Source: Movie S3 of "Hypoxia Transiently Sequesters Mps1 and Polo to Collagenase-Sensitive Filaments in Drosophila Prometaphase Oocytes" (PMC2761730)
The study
The authors film GFP-tagged Mps1 and Polo, two cell cycle kinases, in living Drosophila oocytes and early embryos, and test how oxygen deprivation affects where these proteins are found.

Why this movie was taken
It is the mitotic part of the study. A live, dechorionated syncytial embryo in halocarbon oil expresses GFP-Polo (green) and the red fluorescent histone His2AvD-tDimer (chromosomes). Top left: green channel; top right: red channel; bottom left: merge; bottom right: blank. Imaged on a laser scanning confocal microscope. The printed clock runs from 0.00 to 40.49 min over 78 frames, about 32 s apart. CO2 was pumped into the stage chamber after 6:15 (min:s) to make the embryo hypoxic, and turned off after 11:30; the cover was then opened so that air returned slowly by diffusion. No scale is given.

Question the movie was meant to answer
Does oxygen deprivation affect where GFP-Polo is found, and how much of it, in mitotic embryos, and what do the nuclei do during and after the treatment?

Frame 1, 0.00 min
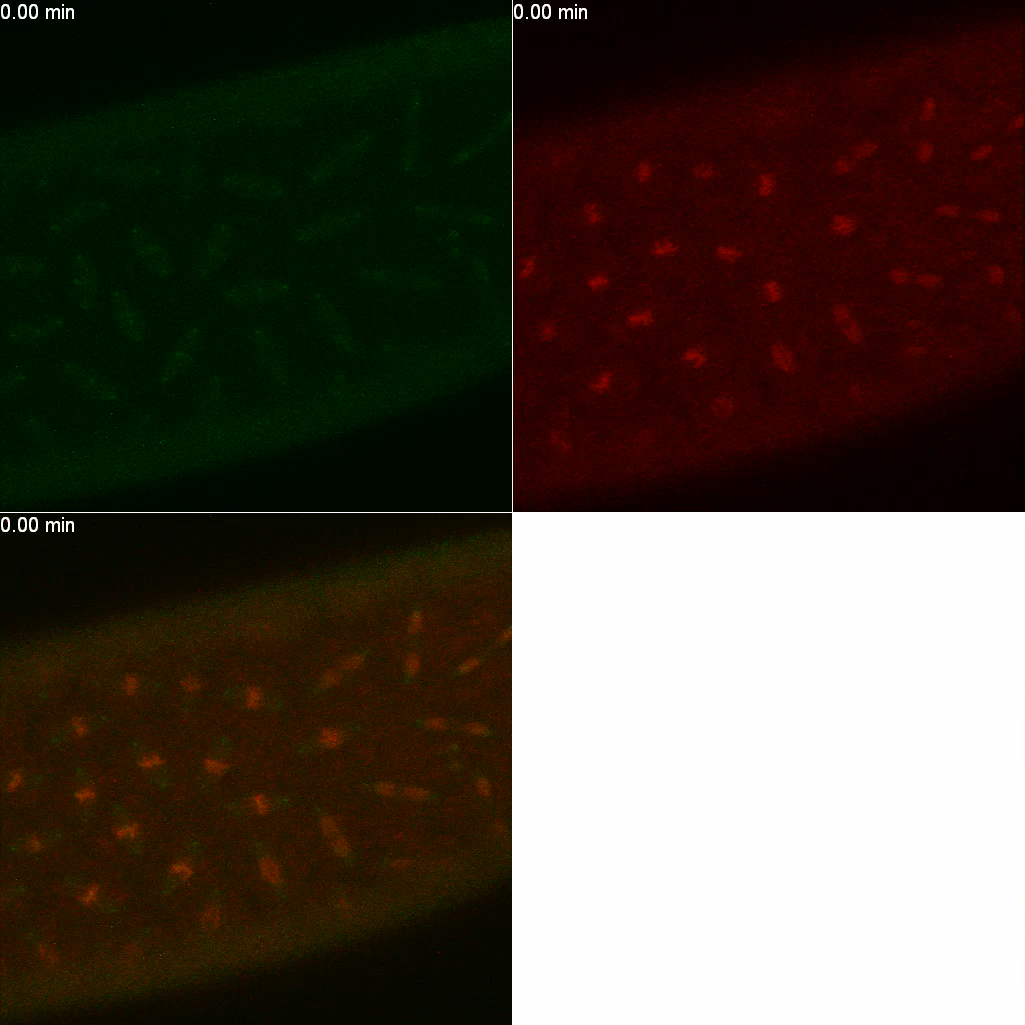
The embryo is a syncytium: its nuclei share one cytoplasm and divide almost synchronously, without cytokinesis, in rapid cycles of S phase and mitosis run by maternal cyclin-Cdk1. Polo kinase works alongside Cdk1. From other work, it matures centrosomes, helps build the spindle, acts at kinetochores and later serves the midzone. Here GFP-Polo reports where the kinase gathers, and His2AvD marks the chromosomes. Hypoxia is known to arrest these embryos reversibly, so the coming CO2 exposure asks whether oxygen loss also redistributes Polo, and whether the nuclei can resume cycling.

Now, still in air, the embryo is in mid-mitosis, with a wave of mitotic exit crossing it. Toward one end of the filmed region, chromosomes sit as compact plates across the middle of their spindles, in metaphase. Toward the other, sister chromatids have separated into paired masses in anaphase, with stretched, just-splitting figures between. Such gradients probably reflect Cdk1 inactivation and APC/C activation spreading through the shared cytoplasm. GFP-Polo is faint but clearly enriched along fusiform spindles with small puncta, some near the poles, perhaps centrosomal; kinetochore signal cannot be resolved with confidence. The wide spacing of the nuclei suggests an early syncytial cycle. This is the normoxic baseline.

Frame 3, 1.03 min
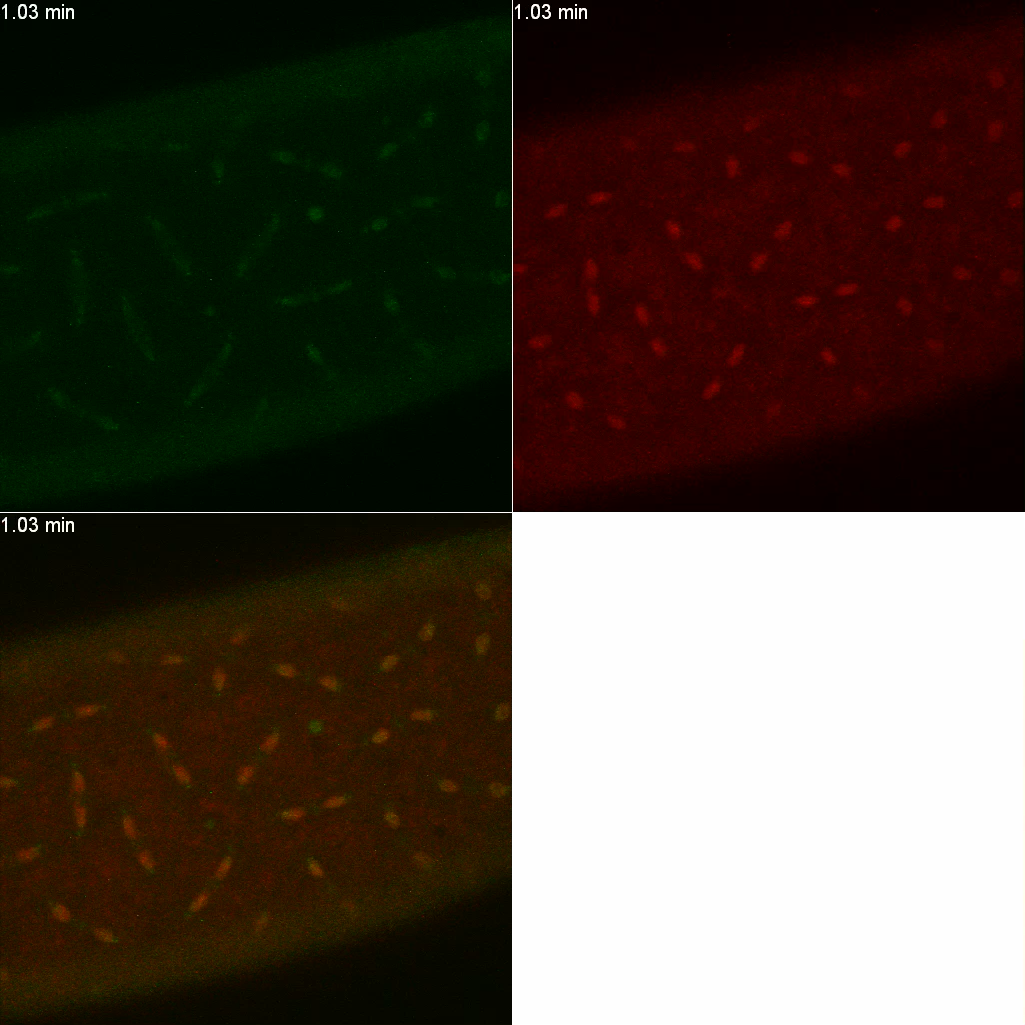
Mitotic exit has now swept the whole filmed region: within about a minute the plates that were still in metaphase have split, so every figure clear enough to score holds paired sister masses. Separase, freed when APC/C destroys securin, would have cut cohesin there, last in the region where plates persisted half a minute in. The wave's order survives. The late nuclei are narrow, close pairs in anaphase, while the leading ones have moved farther apart and rounded up, as in telophase.

GFP-Polo changes with this stage. In the late figures it still lines long, slender spindles, stretched probably by anaphase B sliding of midzone microtubules. In the leading figures it gathers into compact signal overlapping the daughter chromatin, with faint spots between some sisters that may be midzone. This could be Polo on chromatin or its import into re-forming nuclei; the resolution cannot separate them. Since CO2 has not started, this redistribution belongs to normal mitotic exit.

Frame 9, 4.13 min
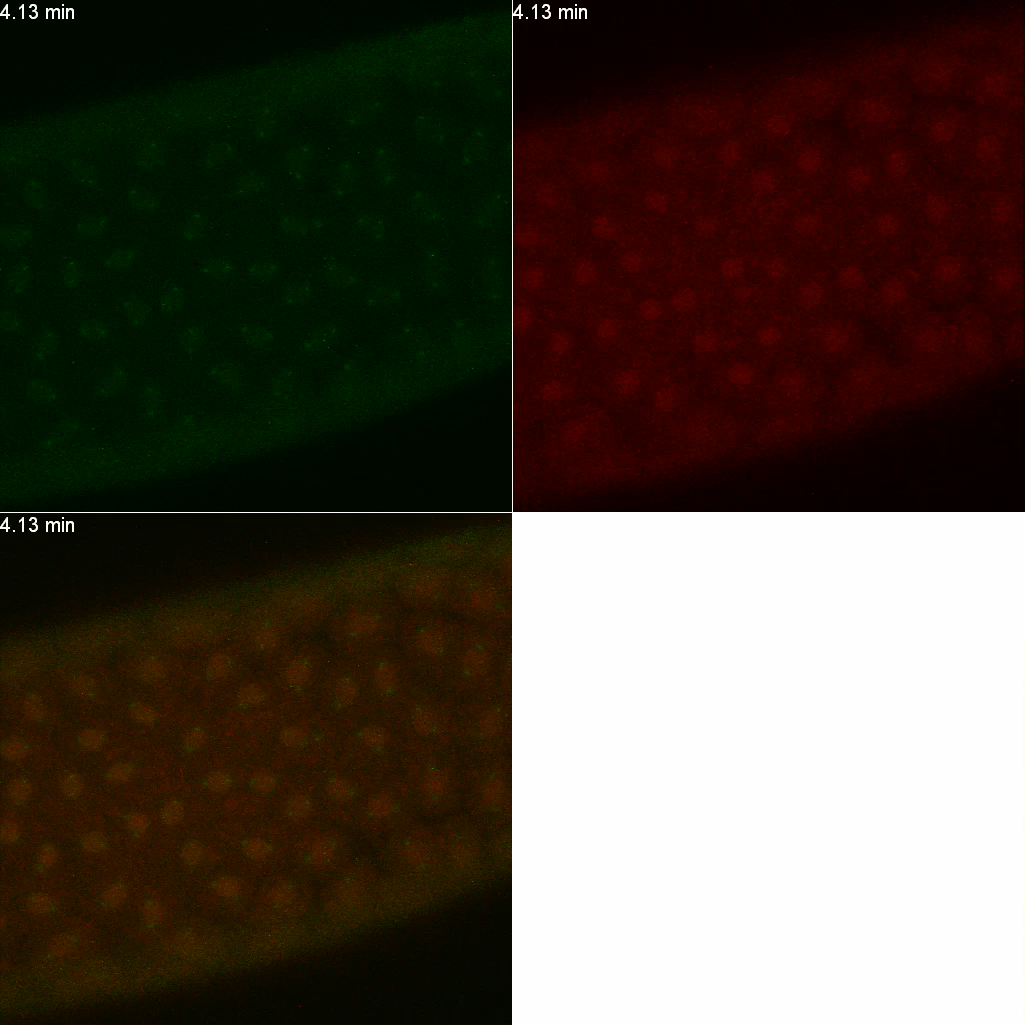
The nuclei have finished mitosis and entered interphase, still in air. The last paired figures round up within about a minute; over the next two minutes each daughter swells and its His2AvD signal turns dimmer and more diffuse, as expected when chromatin decondenses inside a re-formed, importing nucleus. From other work, these cycles lack gap phases, so DNA replication has probably begun, though this movie does not report it. The leading end still has the largest, palest nuclei, so the mitotic wave has carried into interphase.

GFP-Polo leaves the spindles as they disassemble and first fills the compact daughter nuclei. That signal then weakens and spreads, leaving small puncta, many at the nuclear edge and often on opposite sides. These are probably centrosomes, already duplicated and separating for the next spindle; puncta over the chromatin could be centromeric. More nuclei are now visible than the earlier daughters account for, probably because others moved into the focal plane.

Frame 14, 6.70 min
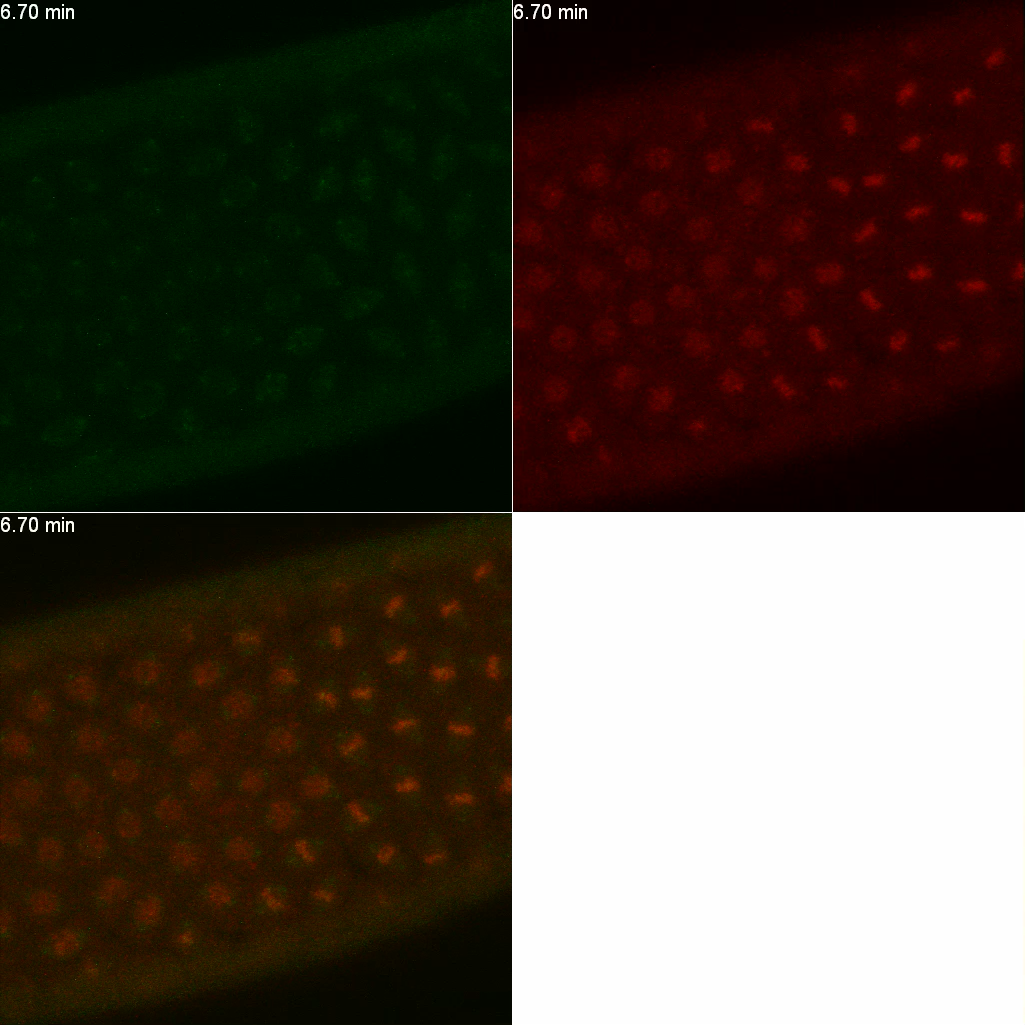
The embryo has re-entered mitosis after only a few minutes of interphase, as expected if rising cyclin B-Cdk1 takes S phase straight into division. Nuclei first keep enlarging, then condense from the leading end: plates appear at its edge by about 5.7 min, and now nearly half the region holds compact metaphase plates. Behind them lie clumped prophase or prometaphase figures, then round, mottled nuclei. The wave thus enters mitosis from the same end that exited first.

GFP-Polo puncta flank the swelling nuclei, often as opposed pairs, strengthening the case for separated centrosomes. Around the plates, Polo now fills broad fusiform areas, consistent with spindle recruitment after nuclear envelope permeabilisation. Puncta also look weaker around lagging nuclei, which could reflect entry, focus or early hypoxia.

CO2 began less than half a minute ago, after the first plates formed, so it did not trigger this entry. No arrest is evident yet.

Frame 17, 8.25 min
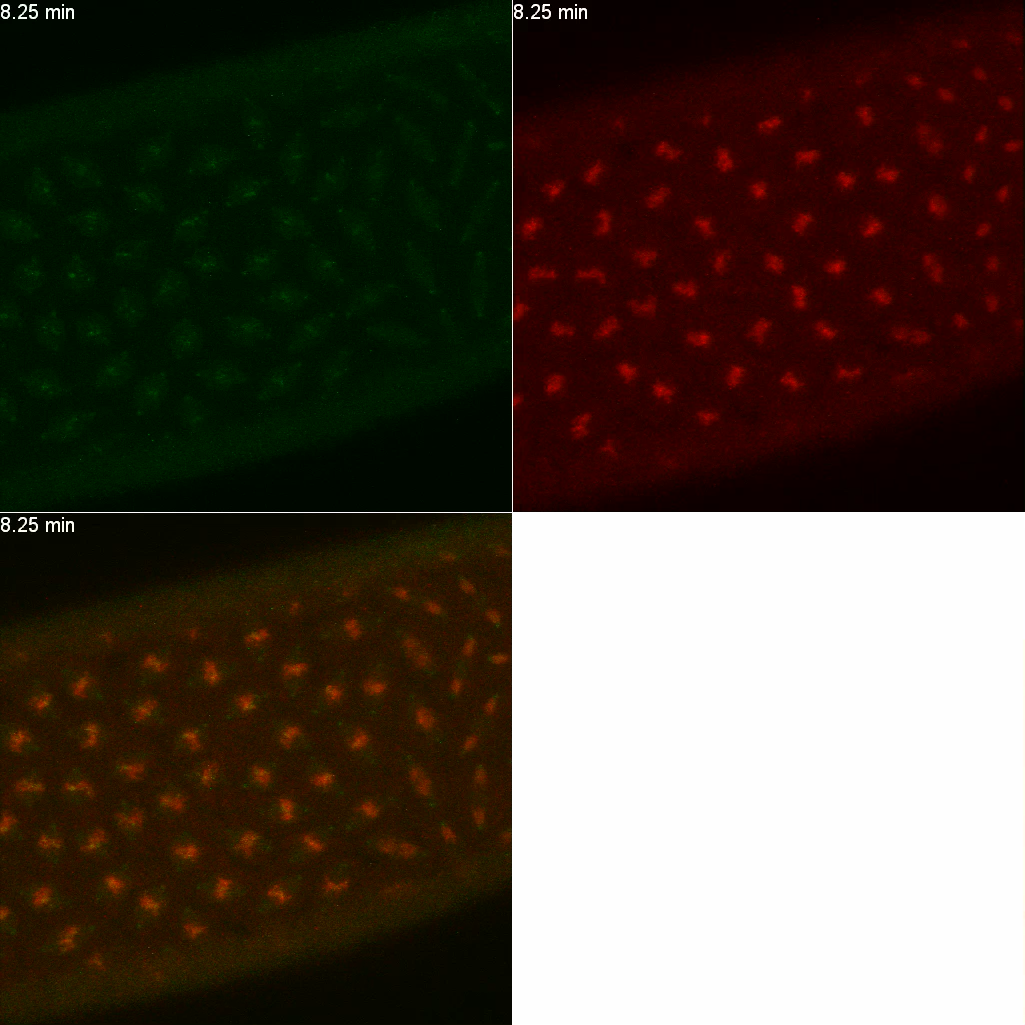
The embryo keeps cycling through its first two minutes of CO2, both entering mitosis and leaving it. The last round, mottled nuclei condense within about a minute and a half, leaving compact chromosome masses across most of the region, many still ragged, as expected while chromosomes congress and align. Meanwhile the leading nuclei enter anaphase: their chromatin first stretches at about 7.2 min, sisters part over the next minute, and the row behind is now elongating. APC/C and separase therefore still act there, so any oxygen-sensitive block has not yet taken hold in those nuclei.

GFP-Polo strengthens on the newly formed spindles, with puncta at their tips, probably centrosomes, and brighter spots over the chromosomes, probably kinetochores. In anaphase it is dimmer and spread along long, slender spindles, as in the normoxic division. The weak puncta seen earlier around lagging nuclei thus probably reflected their earlier stage or focus, since those nuclei have now recruited Polo despite CO2.

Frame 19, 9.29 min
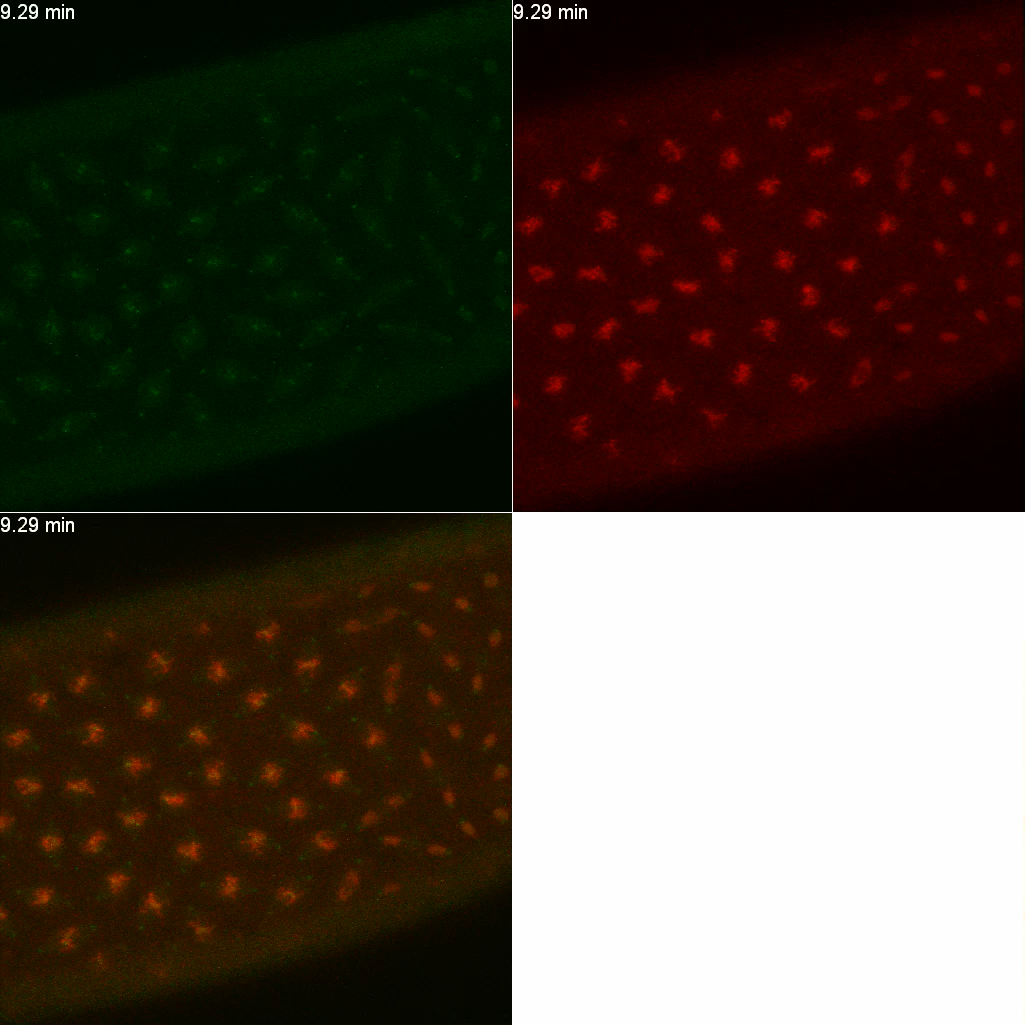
The embryo is still finishing mitosis three minutes into CO2, but only at the leading front. The nuclei that were elongating have split within about half a minute. Those just behind have stretched and begun to part in turn, so APC/C and separase still work there. The first daughters have moved apart and are rounding up, with GFP-Polo gathering over some of their chromatin, as in normoxic telophase.

Most nuclei behind the front do not advance, and some lose alignment. Several that held bar-like plates at about 7.2 to 7.7 min have broadened into ragged, often star- or X-shaped masses, instead of holding the plate until the sisters part. Attachments may be failing, with the spindle checkpoint then restraining APC/C, an early sign of hypoxic arrest. Others entered mitosis later and may simply be waiting for a slow wave, though waiting alone would not loosen a plate.

Those nuclei keep GFP-Polo on their spindles, with puncta at the poles, probably centrosomes, and bright spots over the chromosomes, probably kinetochores. CO2 has not yet clearly displaced the kinase.

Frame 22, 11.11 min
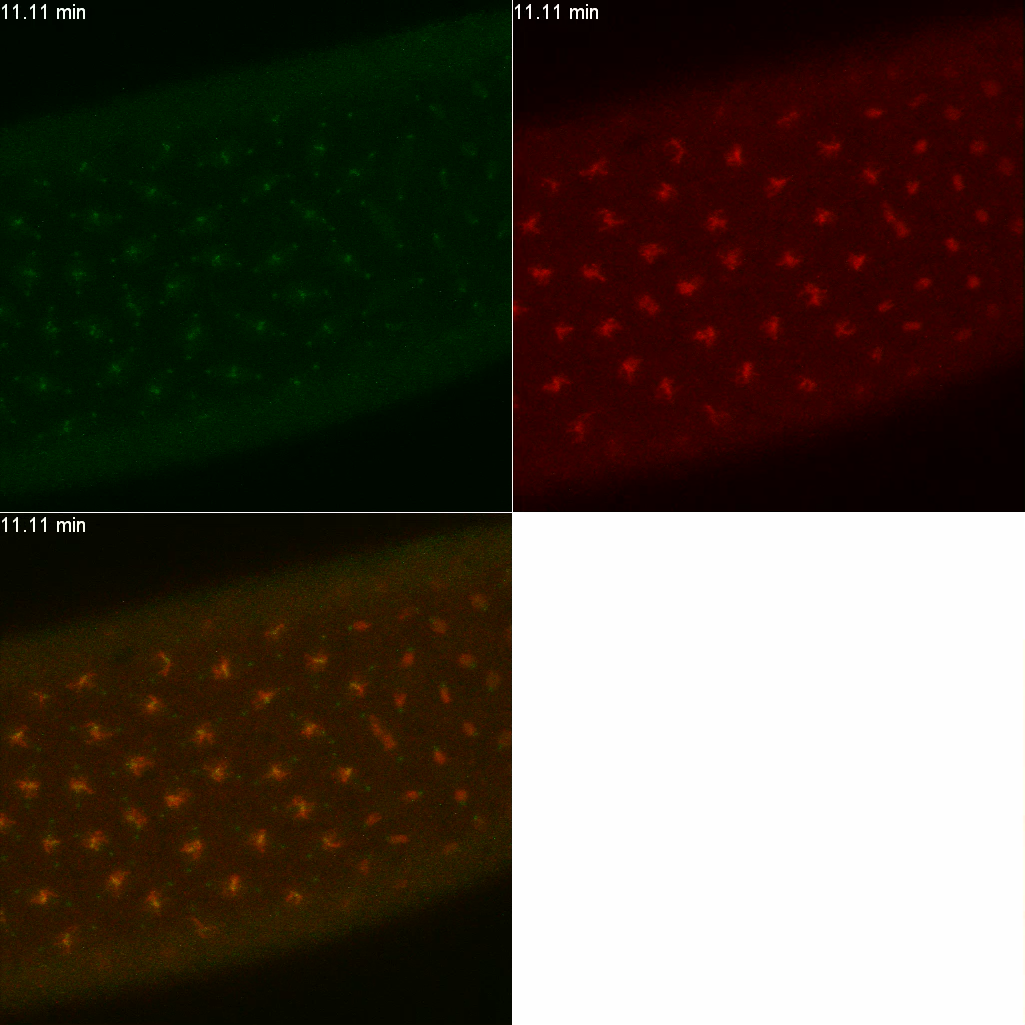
Most nuclei have now arrested in mitosis, nearly five minutes into CO2. In air, anaphase swept the region within about a minute. Here, over nearly two, only the front completes its splits and one nucleus just behind it slowly stretches. Behind them, chromosomes keep nearly the same ragged, star-like shapes, neither tightening into plates nor separating. This weakens the idea that they were merely waiting for the wave. Known hypoxic arrest involves the spindle checkpoint, which would hold APC/C inactive; falling ATP could also stall congression directly.

GFP-Polo also redistributes in the arrested nuclei. Its fusiform spindle haze fades, while spots over the chromosomes become sharper and brighter and polar puncta persist, consistent with loss from spindle microtubules and retention or enrichment at kinetochores and centrosomes. The spindles themselves may be weakening, but no microtubule marker shows this. At the front, anaphase spindle signal also fades, as expected of normal exit, hypoxia or both.

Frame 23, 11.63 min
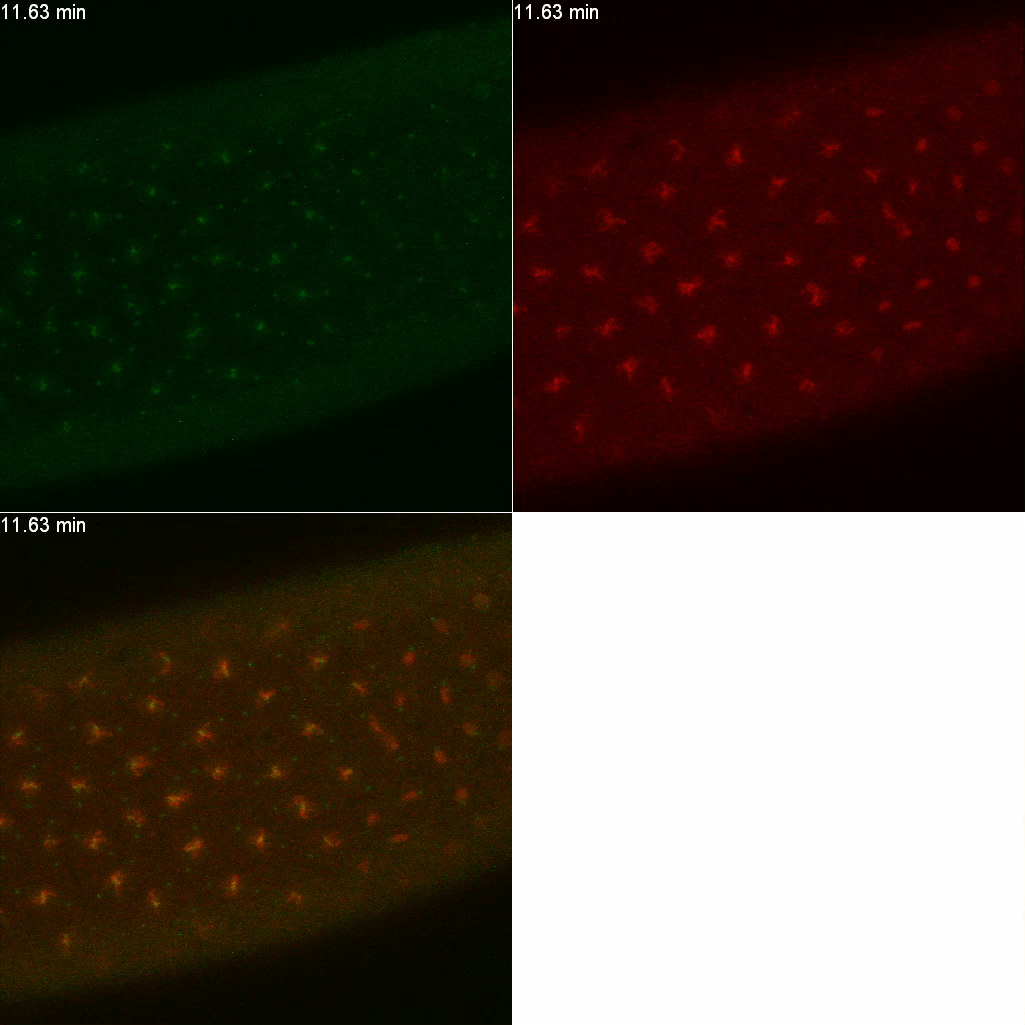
The embryo stays arrested as the CO2 is switched off, about eight seconds before this frame on the printed clock, so what it shows is still the hypoxic state. Air returns only by diffusion, and oxygen would have to restore respiration and ATP before the spindle checkpoint could be satisfied and APC/C released. The chromosomes behind the front keep the same ragged, star-like outlines, nucleus by nucleus, and no new anaphase begins. The daughters at the front also stay small and condensed instead of swelling, suggesting that mitotic exit has stalled there too. The one slowly stretching nucleus thins perhaps slightly at its middle, far slower than anaphase in air.

GFP-Polo persists as spots over the arrested chromosomes, probably kinetochores, and as weaker polar puncta. Both dim somewhat, but His2AvD also fades, most in nuclei near the embryo's edges, so a focus shift is likelier than kinase loss.

